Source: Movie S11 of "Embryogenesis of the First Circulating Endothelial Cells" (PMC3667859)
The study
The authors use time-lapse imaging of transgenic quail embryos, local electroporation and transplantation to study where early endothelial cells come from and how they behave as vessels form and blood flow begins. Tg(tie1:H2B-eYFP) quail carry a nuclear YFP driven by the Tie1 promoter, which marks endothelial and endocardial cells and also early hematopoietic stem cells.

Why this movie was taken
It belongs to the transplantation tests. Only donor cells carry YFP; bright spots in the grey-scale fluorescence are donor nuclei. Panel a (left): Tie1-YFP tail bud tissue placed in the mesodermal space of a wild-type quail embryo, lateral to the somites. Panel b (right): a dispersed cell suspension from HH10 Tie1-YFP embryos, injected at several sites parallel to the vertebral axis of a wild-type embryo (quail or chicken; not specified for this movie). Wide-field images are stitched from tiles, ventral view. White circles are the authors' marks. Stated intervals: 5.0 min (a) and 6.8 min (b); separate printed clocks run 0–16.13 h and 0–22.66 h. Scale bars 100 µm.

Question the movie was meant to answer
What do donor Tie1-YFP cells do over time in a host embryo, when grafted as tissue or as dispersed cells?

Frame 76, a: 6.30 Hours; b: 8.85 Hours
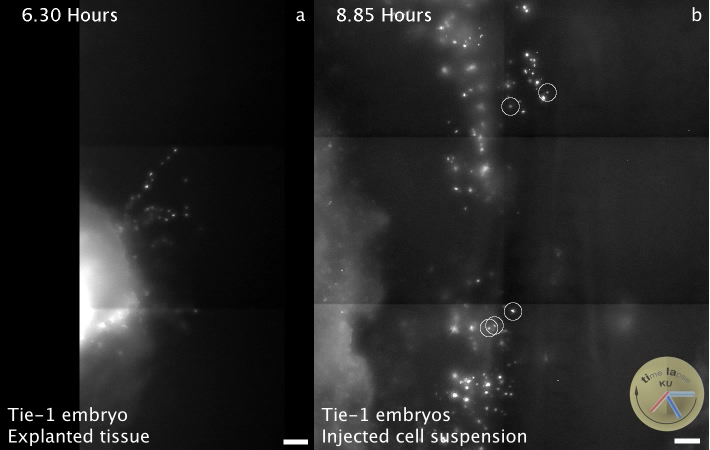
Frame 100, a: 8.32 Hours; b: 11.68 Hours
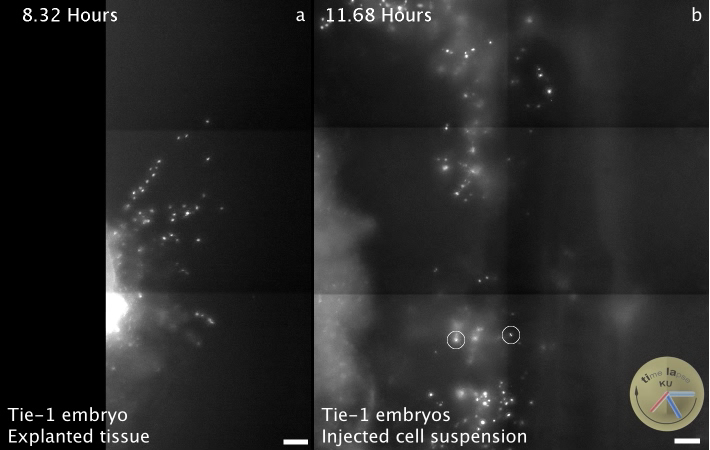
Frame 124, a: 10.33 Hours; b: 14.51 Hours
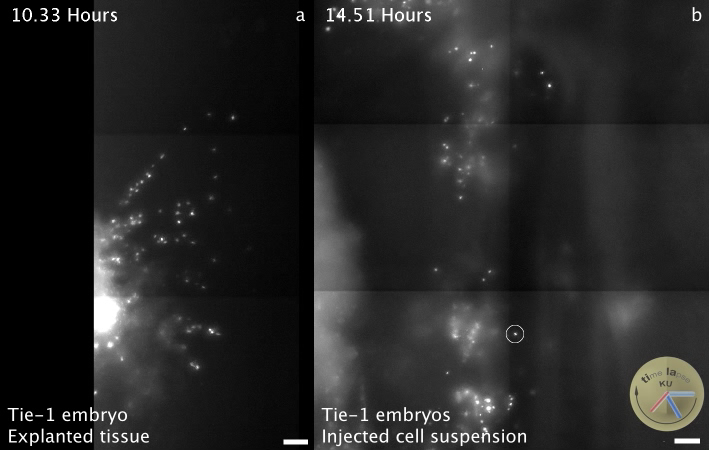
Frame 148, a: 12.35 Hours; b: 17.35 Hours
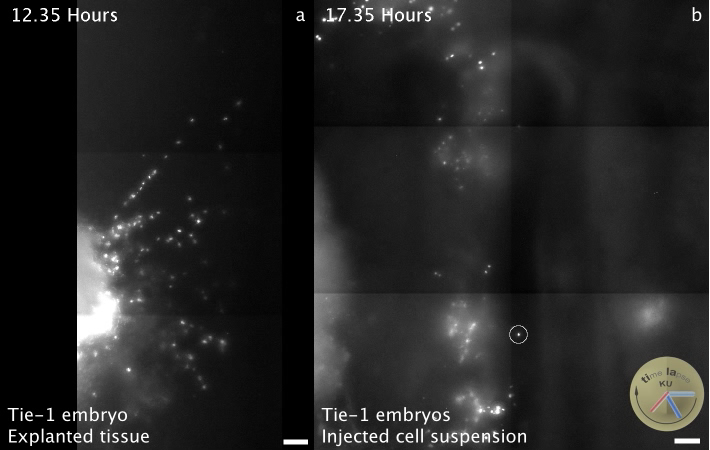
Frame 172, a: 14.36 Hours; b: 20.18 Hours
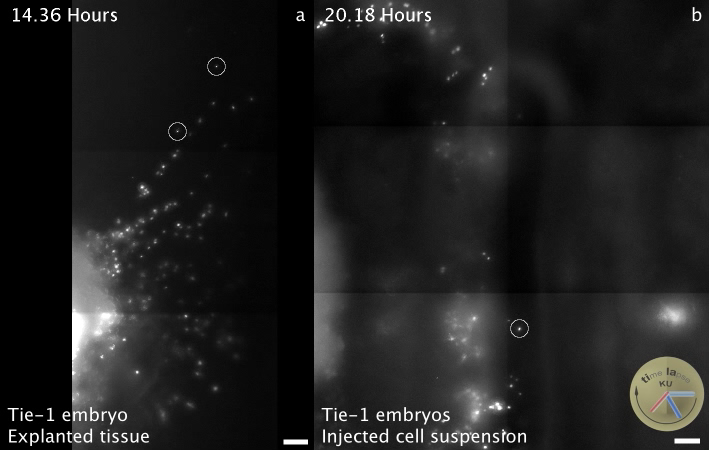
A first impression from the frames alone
Jumping and vanishing donor cells share one longitudinal line, as if in one host vessel. Seen: the faint marked nucleus that runs into the axial gap, a second nucleus circled behind it around frame 94, and the long-stationary circled nucleus further along the axis all lie at nearly the same distance from the axis. The first two move or are marked in single file. The third stays for hours, then vanishes within one interval. Most other donor nuclei lie in patches to one side and only creep. Inference: the line may be a perfused longitudinal vessel, such as a dorsal aorta, which a few injected cells entered and lodged in. If so, location in a conduit, not cell type, would decide which cells jump. Established: the dorsal aortae run longitudinally beside the axis and carry early flow. No wall or flow is visible here.

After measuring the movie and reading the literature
Jumping grafted cells only partly share one line
Four of six marked injected blood-vessel cells move or vanish near one lengthwise line beside a host embryo's axis, but two marked and at least three unmarked cells jump or vanish away from it, and the paper already says such cells enter host vessels and the bloodstream.

The tests that would decide this, a host vessel label and visible flow, cannot be run on this movie, and the tests that could be run do not favour a special line. Four of six circled donor cells in panel b do lie near one longitudinal line. The clearest is a dim nucleus that runs about 300 µm tailward in frames 88-98 with a lateral SD of about 11 µm over its track, then vanishes. A second disappears at the same lateral position, and a bright one is lost between frames 182 and 183 while its neighbours remain.

The picture of three cells in single file needs correcting. The isolated circled nucleus is two cells in turn. The first divides around frames 80-84; one daughter is gone by frame 86 and its unmarked sister stays at least to frame 104. The circle then sits on a neighbour that had crept in from the side. Two of the six circled cells moved elsewhere: one apparently leapt about 250 µm tailward, 155 µm nearer the midline, and one moved sideways.

Several measurements weaken the line. Four of six random nuclei fall within 16 pixels in 15-19% of draws, because cells were injected in a row beside the axis. About one nucleus in six to nine lies in the band, and most stay put. An automated search for losses at first suggested a medial excess, but only five of twelve events hold by eye, and three of these are off the line, one about 270 µm lateral. The dark edge that guides the eye is partly a stitch seam.

Perfused host vessels remain the best explanation for the large displacements. Two of three point tailward, as aortic flow would, while aortic wall cells are reported to move towards the heart. The line maps roughly to the edge of somites and axis in the paper's DIC inset. This is inference: no wall or flow is seen, and one shared vessel is only about 30% likely. The stronger claim, that location and not the cell decides who jumps, fails on the sisters and the still nuclei.

The paper already states that suspension cells join host vessels, jump and enter circulation, and names the post-division loss; it also describes aortic shedding. Only the approximate alignment of four cells in one embryo is unreported.

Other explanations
1. Selection and geometry, for the shared line (about 45%): boluses were injected in a row parallel to the axis. For: chance figures of 15-19% (four of six) and ~60% (three of six in 15 px). Against: the runner itself covers 92 px axially with lateral SD 2.8 px.
2. Stitch seam makes the line look real: explains part of the visible edge; not the nuclei, which move independently of it.
3. Self-propelled migration: plausible for slow phases and the medial creep of the pair member; unlikely (~5%) for steps of 90-250 µm per interval.
4. Focus loss, bleaching or death at vanishing: about 10% for the frame-183 loss. Against: neighbours persist, 7-9 focal planes were taken. Death in one interval is not excluded.
5. Wrong linking: frames 78-79 could be two cells (~30%).
6. Vein or lateral network instead of aorta: ~25%. Tailward motion speaks against a vein; the sideways move and lateral losses speak for a network.

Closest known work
Nearest: PMC3667859 (source, opened): same cells, jumps and flow explanation, and native aortic shedding in S2 and S8; lacks lateral positions and an aortic assignment for donor cells.
PMC2939056 (passages opened): same quail line; aortic wall endothelial cells move towards the heart. No grafted cells.
PMC3195083 (passages opened): quail-chick chimeras; circulating endothelial cells sometimes integrate into vessels. Fixed tissue, no jumps.
PMC10495111, PMC7986287, PMC7717972: search results only, not opened.
Left as new: only the approximate alignment of four of six marked cells in one embryo.

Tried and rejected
Drift as cause of the jumps: rejected. Seam as cause of nucleus positions: rejected, but it makes part of the stripe edge. Single identity of the isolated nucleus: rejected. Medial excess of losses in the automated scan: my first report used 9 against 3; inspection by eye leaves 3 medial and 2 lateral clear losses, so the excess is withdrawn. The scan finds the known frame-182 loss but misses the dim runner and second nucleus. Two of its clear losses fall in the same interval, 119-120; not explained. Unmarked sister: followed only to frame 104 (peak 32.1 in frame 96, 10.4 in 104, 3.7 in 112). Panel a circles follow an oblique path and do not test an axial line. The first ring detector crashed and was rewritten.

